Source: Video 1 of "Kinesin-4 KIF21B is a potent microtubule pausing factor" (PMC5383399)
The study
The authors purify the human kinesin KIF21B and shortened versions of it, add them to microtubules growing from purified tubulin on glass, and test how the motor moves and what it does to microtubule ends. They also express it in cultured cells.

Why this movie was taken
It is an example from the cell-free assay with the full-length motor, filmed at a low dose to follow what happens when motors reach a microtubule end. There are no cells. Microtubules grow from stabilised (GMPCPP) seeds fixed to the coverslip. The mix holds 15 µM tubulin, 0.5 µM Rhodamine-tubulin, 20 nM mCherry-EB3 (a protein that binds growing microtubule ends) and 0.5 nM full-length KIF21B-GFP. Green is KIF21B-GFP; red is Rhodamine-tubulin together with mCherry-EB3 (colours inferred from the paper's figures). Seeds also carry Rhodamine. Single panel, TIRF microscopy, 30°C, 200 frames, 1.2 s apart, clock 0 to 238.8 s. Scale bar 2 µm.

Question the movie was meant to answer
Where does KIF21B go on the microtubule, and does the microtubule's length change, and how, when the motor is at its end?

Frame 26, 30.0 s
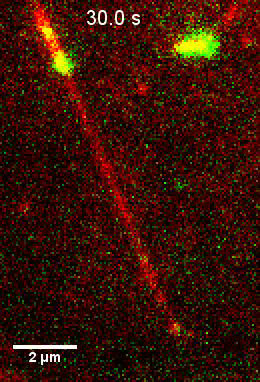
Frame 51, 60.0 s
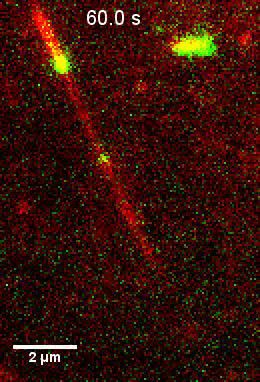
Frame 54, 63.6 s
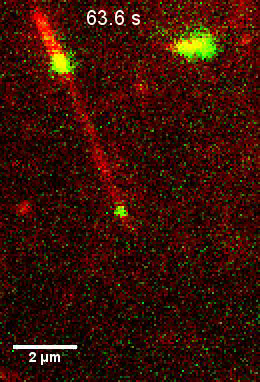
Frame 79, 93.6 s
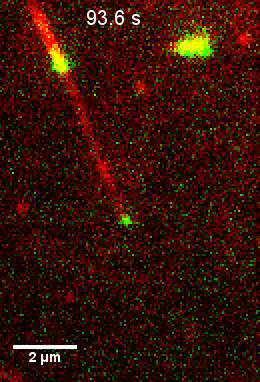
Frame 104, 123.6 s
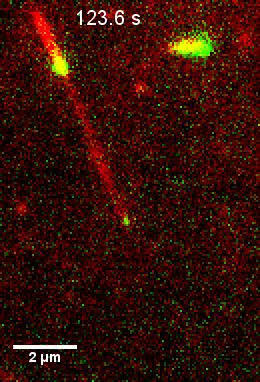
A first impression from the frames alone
A plus-end-directed motor meets a depolymerising end and shortening stops within about 1-2 s. Seen: the end shortens at about 0.3 µm/s with no visible motor. KIF21B runs into it at about 65 s, and the extension then stays near 5.2-5.3 µm. Established: a shrinking end is uncapped, and a walker reaching it would often be expected to fall off with the curling protofilaments. Inference: KIF21B can capture and stabilise a shrinking end as well as slow a growing one, perhaps by holding or straightening terminal protofilaments. Motor and end stop together, but this is one event and a stable lattice patch could give the same result.

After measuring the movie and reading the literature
Motor stops a shrinking microtubule end (already published)
In one event, a KIF21B motor walked into a rapidly shrinking microtubule end and the shrinkage stopped in the same 1.2 s frame; whether the motor caused the stop is untested, and the authors already report and plot this event as their only such example.

What is untested comes first: that the motor caused the stop, and how. This is one event. Counting many encounters, comparing ends that meet no motor, and tubulin washout cannot be done with the paper's two movies, and the paper's own account of motors and mutants at shrinking ends mostly goes against a general effect.

What is seen. The growing end, about 9.6 µm from its seed, loses its KIF21B at about 52-54 s and shortens at 0.3 µm/s on average. A second KIF21B walks from the seed at about 0.46 µm/s. At 64.8 s motor and end coincide at 5.2 µm, and from that frame the end does not shorten. It has no net drift to 238.8 s; 136 of 144 later frames lie within 0.6 µm of 5.2 µm. Stage drift is about 0.1 µm. The observation is right.

Did the motor do it? For: one-frame coincidence, a motor that stays, and, in the paper's longer kymograph, shortening that resumes when the last GFP goes. Against: the end had slowed near 8.0 µm with no motor there, and its last step before the stop was already slow, so a weak lattice-based arrest just before contact is possible at this frame rate. The stop lies beside a bright lattice patch. The pause outlives about 45 s of near-absent GFP, perhaps a bleached motor. A faint static green spot lay 0.15 µm from the stop beforehand, but 2% of background windows match it, so I do not claim it.

Elsewhere. Video 2 gives 0 repeats. One end loses its stalled motor, shrinks about 0.9 µm past it and regrows with no visible motor. Another shrinks about 0.65 µm and turns about 0.4 µm before reaching a faint stalled motor. Neither is a motor walking into a shrinking end; neither supports general arrest. I put 65-70% on the motor causing or being needed for this pause, and under 10% on KIF21B arresting shrinking ends in general.

Is it new? No. The authors write that motors at shrinking ends usually detach without effect and that they saw one exception, this movie. Figure 3-figure supplement 2 is titled for it and plots its tip, motors and intensity. The idea of motor and tail holding a few protofilaments is their model; neither movie shows protofilaments. The other figures of this assay and both supplementary files add no second case. The nearest other papers opened concern ends pausing in T cells and a tail that binds along one protofilament.

Verdict: a real, single event, already published; the general reading is not supported.

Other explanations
1. Stable lattice patch or spontaneous stop, with the motor arriving by chance and then maintaining the pause, about 20%. For: the stop lies just beyond a bright red patch (about 4.7-5.2 µm); motor-free slowing at 8.0 µm; motor-free rescue in Video 2, 1 of 2 shrinking ends examined there. Against: arrival in the same frame; the end neither regrows at once nor shrinks, unlike that Video 2 rescue; shortening resumes at last GFP loss.
2. KIF21B or debris already fixed at the site, about 10%. For: a faint static green spot at (129,224), frames 25-45, about 0.15 µm from the stop. With the search allowed for, its z is 4.6, and 2% of 500 equal off-microtubule windows reach that. Against: window maxima along the lattice are mostly 0.4-3.6, but one at 8.5 µm reaches 5.8 (possibly contaminated by the nearby tip motor); aperture z at the stop itself is only 1.9. Marginal, not established.
3. Unresolved shortening or drift, under 2%: drift about 0.1 µm, tip slope about zero.

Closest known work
Nearest, opened: PMC5383399 (the source). Same event, same conclusion; nothing is left as new except finer timing (slowing at 8.0 µm and just before contact) and a marginal faint spot.
PMC7817182 (passages read): KIF21B in T cells pauses ends, usually followed by catastrophe; relates a report (Ghiretti 2016, not opened) of KIF21B mainly on depolymerising ends and lattices at 50-300 nM. Differs: no arrest of a shrinking end in the passages read.
PMC13484071 (passages read, preprint): the KIF21B tail binds along a single protofilament; structure, not end dynamics.
PMC9451533 and PMC3260198 (abstracts only): KLP-12 growth inhibition; GMPCPP islands promote rescue (basis of rival 1).

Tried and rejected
Straight-band step fit of the tip failed before 56 s because the microtubule bends; replaced by a tracked centre line. Drift and repeated frames rejected. Faint pre-arrival spot tested by time block and then with the search allowed for: marginal (2%), not claimed. My first reading that a Video 2 end shrank back to its stalled motor and regrew was withdrawn: it turned at 13.16 µm with the motor at about 12.75 µm. The motor signal there is faint (z often about 3). No motor walking into a shrinking end was found in Video 2.

